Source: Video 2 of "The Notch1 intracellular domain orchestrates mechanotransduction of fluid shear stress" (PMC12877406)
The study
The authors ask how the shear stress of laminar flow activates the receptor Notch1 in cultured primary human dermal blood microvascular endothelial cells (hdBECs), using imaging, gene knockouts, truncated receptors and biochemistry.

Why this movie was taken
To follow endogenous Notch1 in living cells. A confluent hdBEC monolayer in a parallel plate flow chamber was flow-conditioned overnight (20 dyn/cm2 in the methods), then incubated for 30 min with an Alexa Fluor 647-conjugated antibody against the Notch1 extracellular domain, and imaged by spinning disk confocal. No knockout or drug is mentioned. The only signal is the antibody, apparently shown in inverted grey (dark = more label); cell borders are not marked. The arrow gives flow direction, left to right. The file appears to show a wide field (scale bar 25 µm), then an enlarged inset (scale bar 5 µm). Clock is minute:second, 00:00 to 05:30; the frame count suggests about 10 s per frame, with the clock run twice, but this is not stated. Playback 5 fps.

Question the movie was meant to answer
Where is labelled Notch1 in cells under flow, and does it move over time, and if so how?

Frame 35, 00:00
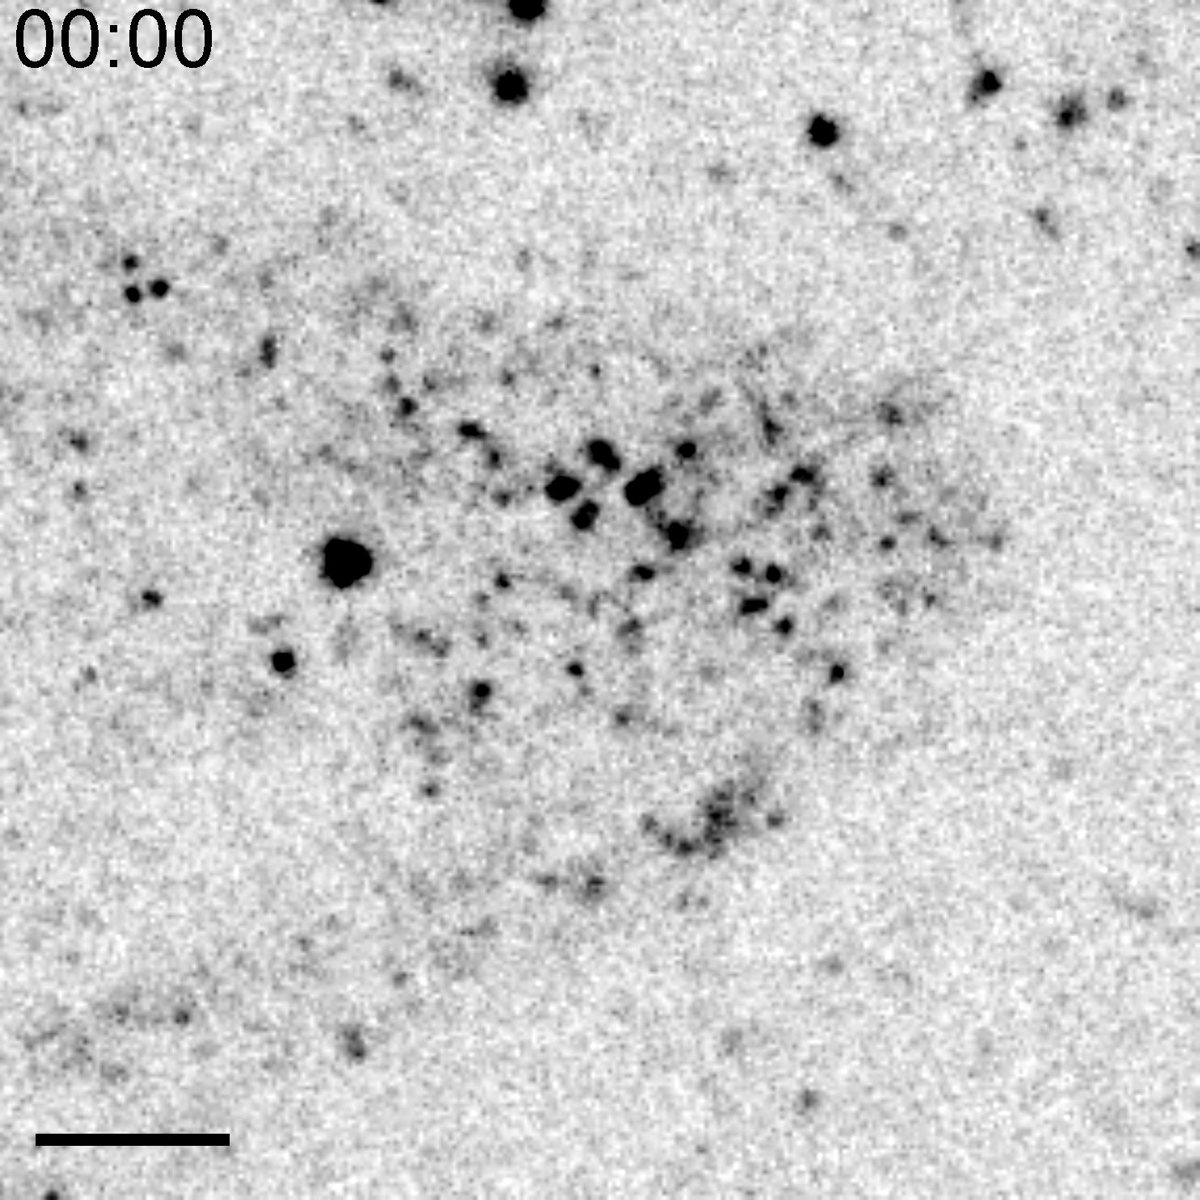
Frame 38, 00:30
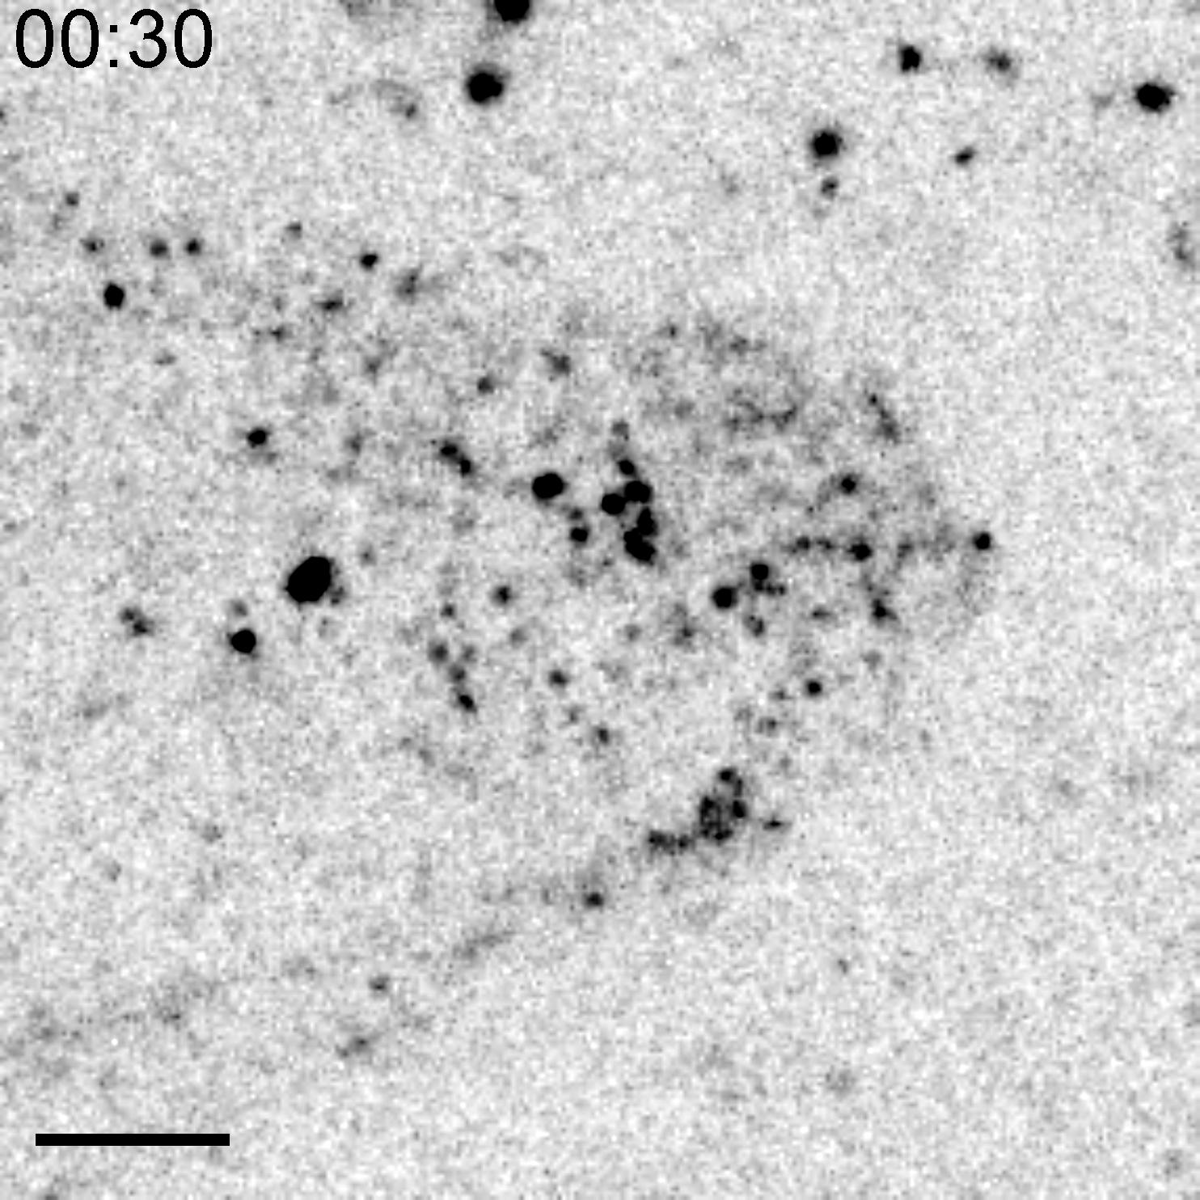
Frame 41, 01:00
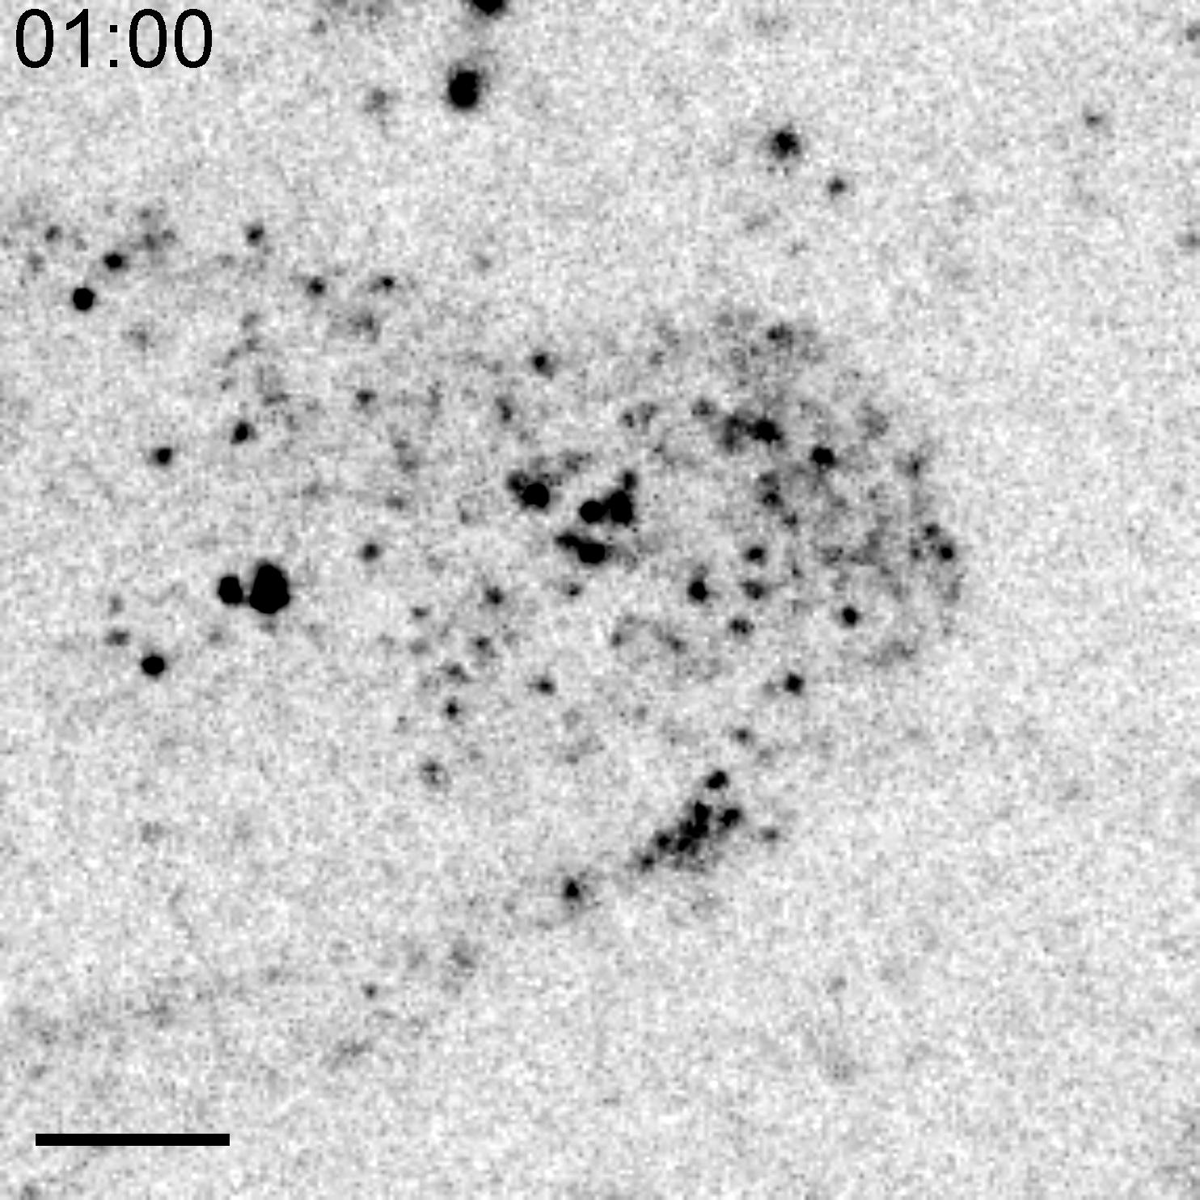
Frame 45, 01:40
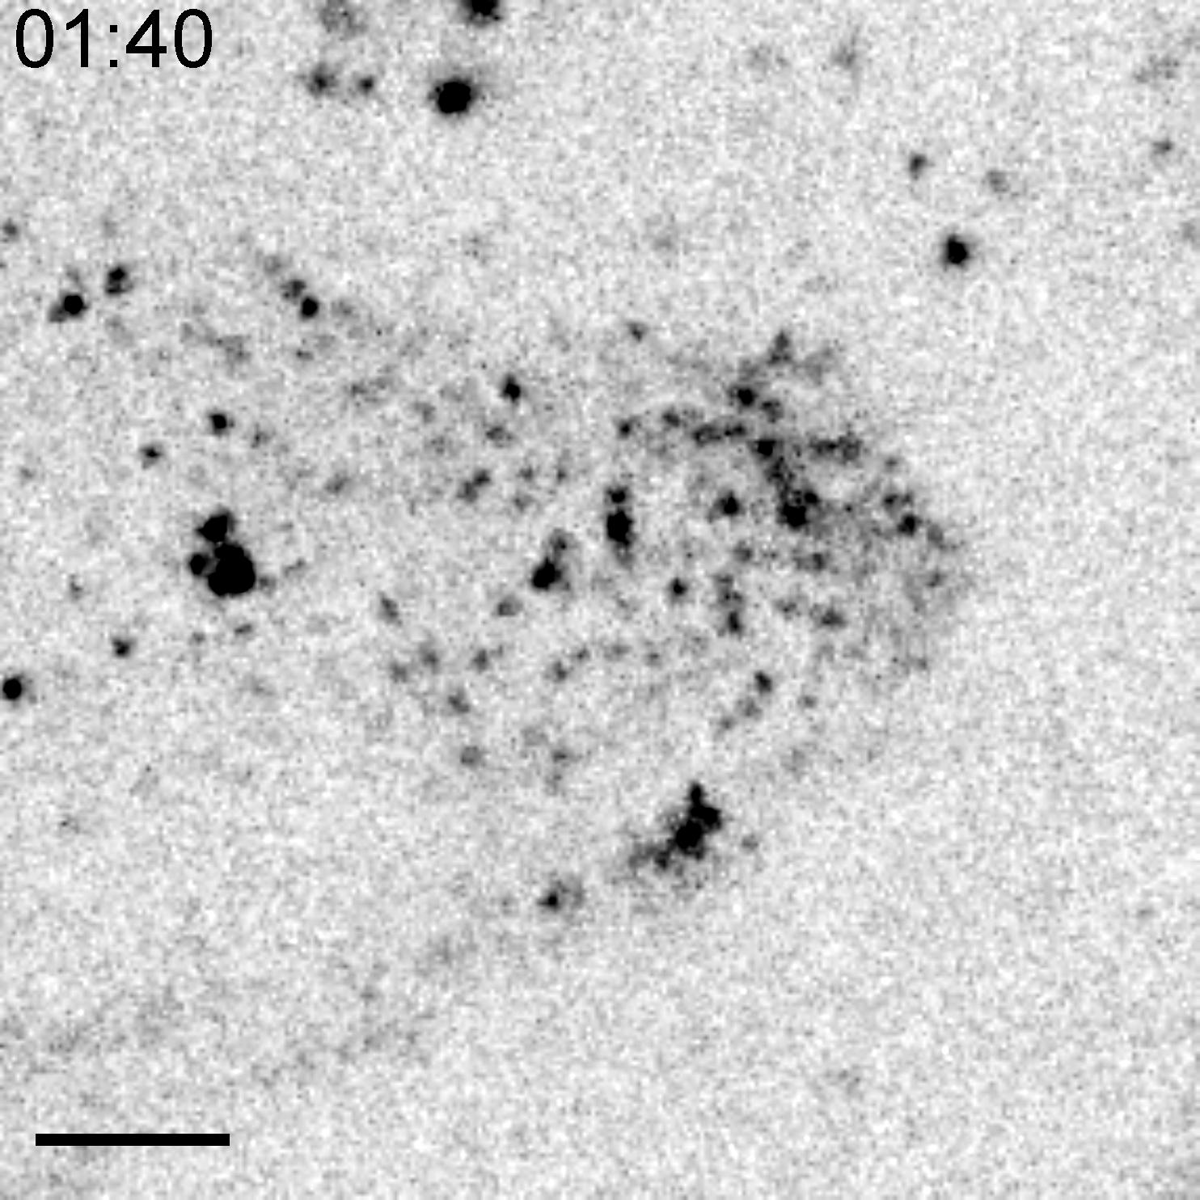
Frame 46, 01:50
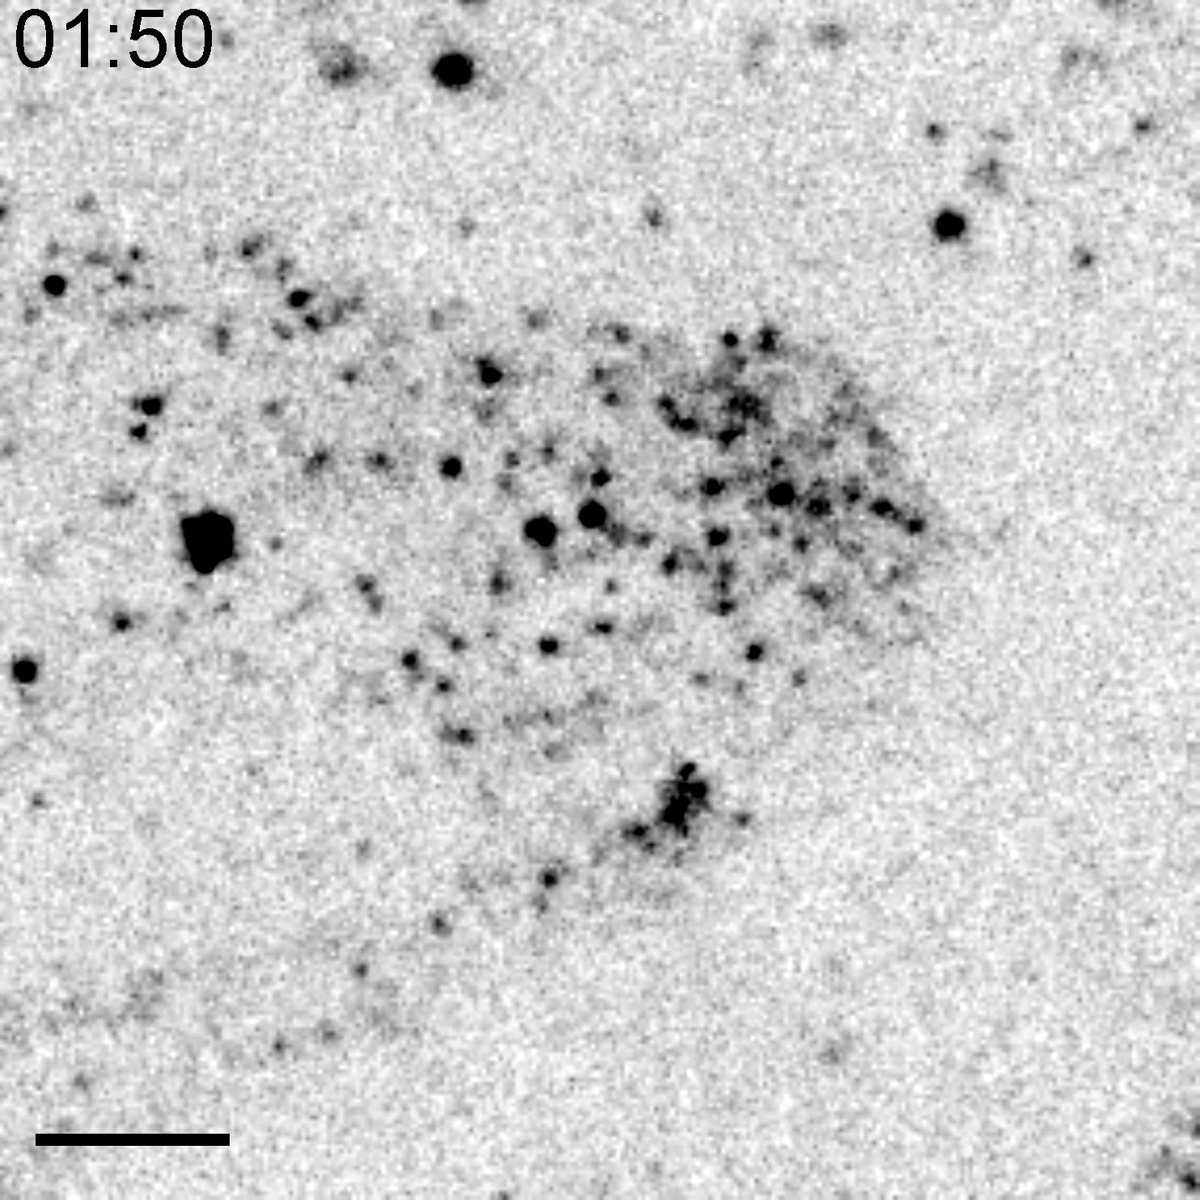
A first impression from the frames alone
The Notch1 pool at the tip persists while its own fine label drifts upstream beneath a nearly fixed front. Seen: the fine pattern moves against the flow (about 1 µm/min in the notes, fastest around 02:40-03:10), while the flank patch and front move much less. The tip still ends rich in label. Inference: simple tethering or flow sweeping receptors to a dead end would not give this. A treadmill would: receptor clusters ride retrograde cortical actin inward and labelled receptor returns to the rim. If unbound antibody was washed out (not stated), newly made receptor would be dark, so the supply would have to be recycled or surface-diffusing labelled Notch1. Drag by actin on a mechanosensitive receptor could also load force on it, which is speculation and not shown.

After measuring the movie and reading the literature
Labelled Notch1 drifts upstream; treadmill not shown
At the downstream tip of one endothelial cell, antibody-labelled Notch1 dots creep slowly against the flow, but the tip itself also pulls back, the label clearly outruns the front only during the middle two minutes, and nothing shows that receptor is recycled to the front.

The tests the treadmill needs either cannot be run or came out weak. There is no actin channel, no bleaching and no washout control. The one test that can be run, whether label outruns its front, is not resolved over the whole clip in any of seven tips, the boxed one included.

Endothelial cells under steady flow gather Notch1 at their downstream end. Here the receptor carries a fluorescent antibody, and the first reader saw fine label slide upstream beneath a nearly fixed front in one tip.

The slide is real in the image frame. The pattern in the boxed tip moves against the flow at 0.55-0.75 µm/min, the wide view of the same cell agrees, and an artificial shift was recovered. Fine label alone moves at 0.57-0.73 in the tip, and bright bodies at 0.8-0.9, so it is not special to fine label. Tracks of dim puncta did not confirm a direction.

The front is not fixed. It retreats about 2 µm, and the labelled area shrinks by a third as its mean signal rises about as much, so part of the persistence is compaction. Label minus front averages -0.37 µm/min with an interval reaching zero. It is clear only in the middle 110 s, at about -1.0, when the front advances. In the last 110 s the front retreats as fast as the label or faster. The claimed speed peak does not stand out.

Does the tip need a supply? It keeps 80-100% of its label where transport at 0.40 µm/min would leave 56-74%. But three quarters of the signal has no measured speed, the flank patch brightened by a fifth, and background error is of similar size. Other tips keep similar shares. Free antibody may still be binding, as no wash is stated.

The central fact is in the paper. It describes retrograde transport of labelled Notch1, and Fig 2F ii circles a particle moving upstream in this inset. It proposes continuous cis-endocytosis and speculates about cortical actin. Reviewers doubted that the movie separates clusters from vesicles. Figs 1, 3, 4, S1 and S3 add no speeds or recycling.

Verdict: a confirmed drift already reported, an overstated fixed front, and an untested treadmill at about 10%. Actin plus a border marker, with rim bleaching after washout, would decide it.

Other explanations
1. Treadmill with labelled receptor returning to the rim. Needs: label outrunning a steady front, resupply of the rim, co-motion with actin. First: resolved only in the middle 110 s of one tip, and absent or reversed in the last 110 s. Second: retained label 0.80-1.00 against 0.56-0.74 expected is suggestive, but correcting for the flank's 18-20% brightening, or using 0.25 µm/min, removes most of the gap. Third: cannot be run, no actin channel. About 10%.
2. Fresh binding of free antibody. The methods state 30 min at 1:100 before imaging and mention no wash. It could refill the rim and brighten the flank without recycling. Untested; about 25% as a contributor.
3. Tip retraction or stage drift alone. FOR: label and front are not separable over the clip in 0 resolved of 7 tips. AGAINST: the middle window; label in the boxed tip is faster than the flank patch; one perinuclear group moves downstream at +0.21, against pure stage drift. About 10% as sole cause.
4. Focus or height change: frame differences rise near frames 45-46. It may affect the label balance, not a directed drift.

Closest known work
Nearest, opened: PMC12877406 (source), same cell and same retrograde direction, assigned to cis-endocytosis; what is left as new is only the speed, the fine-versus-bright split and the front comparison. PMC5696341 (opened by keyword): Notch1 clusters at the downstream pole and re-polarizes within 1 h of flow reversal; no live retrograde drift in the passages read. PMC10086590 (opened by keyword): VE-PTP polarizes downstream and enters endosomes under flow; another protein. PMC11213468 (opened by keyword): downstream caveolin-1 and F-actin domains; makes actin coupling plausible, shows no receptor flow. PMC12936205 and PMC2912367 (search openings only): receptor microclusters moved by retrograde actin flow at the immune synapse; same proposed mechanism, other receptors and cells.

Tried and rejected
My own earlier claim that the boxed tip alone shows a clear excess over its front (-0.75 against -0.15) did not survive: with row-wise contours its front slope ranges from -0.40 to +0.02 by threshold and every interval for the excess includes zero. The wide-view fronts are threshold-dependent and intervals wide, so 0 of 7 is lack of resolution as well as lack of effect. T7 was dropped because its front could not be followed. Puncta tracking was ambiguous; 3-px-step correlation too coarse. A wide-view window misplaced over the flank patch gave -0.22 and was corrected. A wrong Video 1 scale bar was corrected. Rim speeds in 4-frame windows are too uncertain. Phase correlation of the wide view jumps at frames 11-13 and was not used as stage drift.

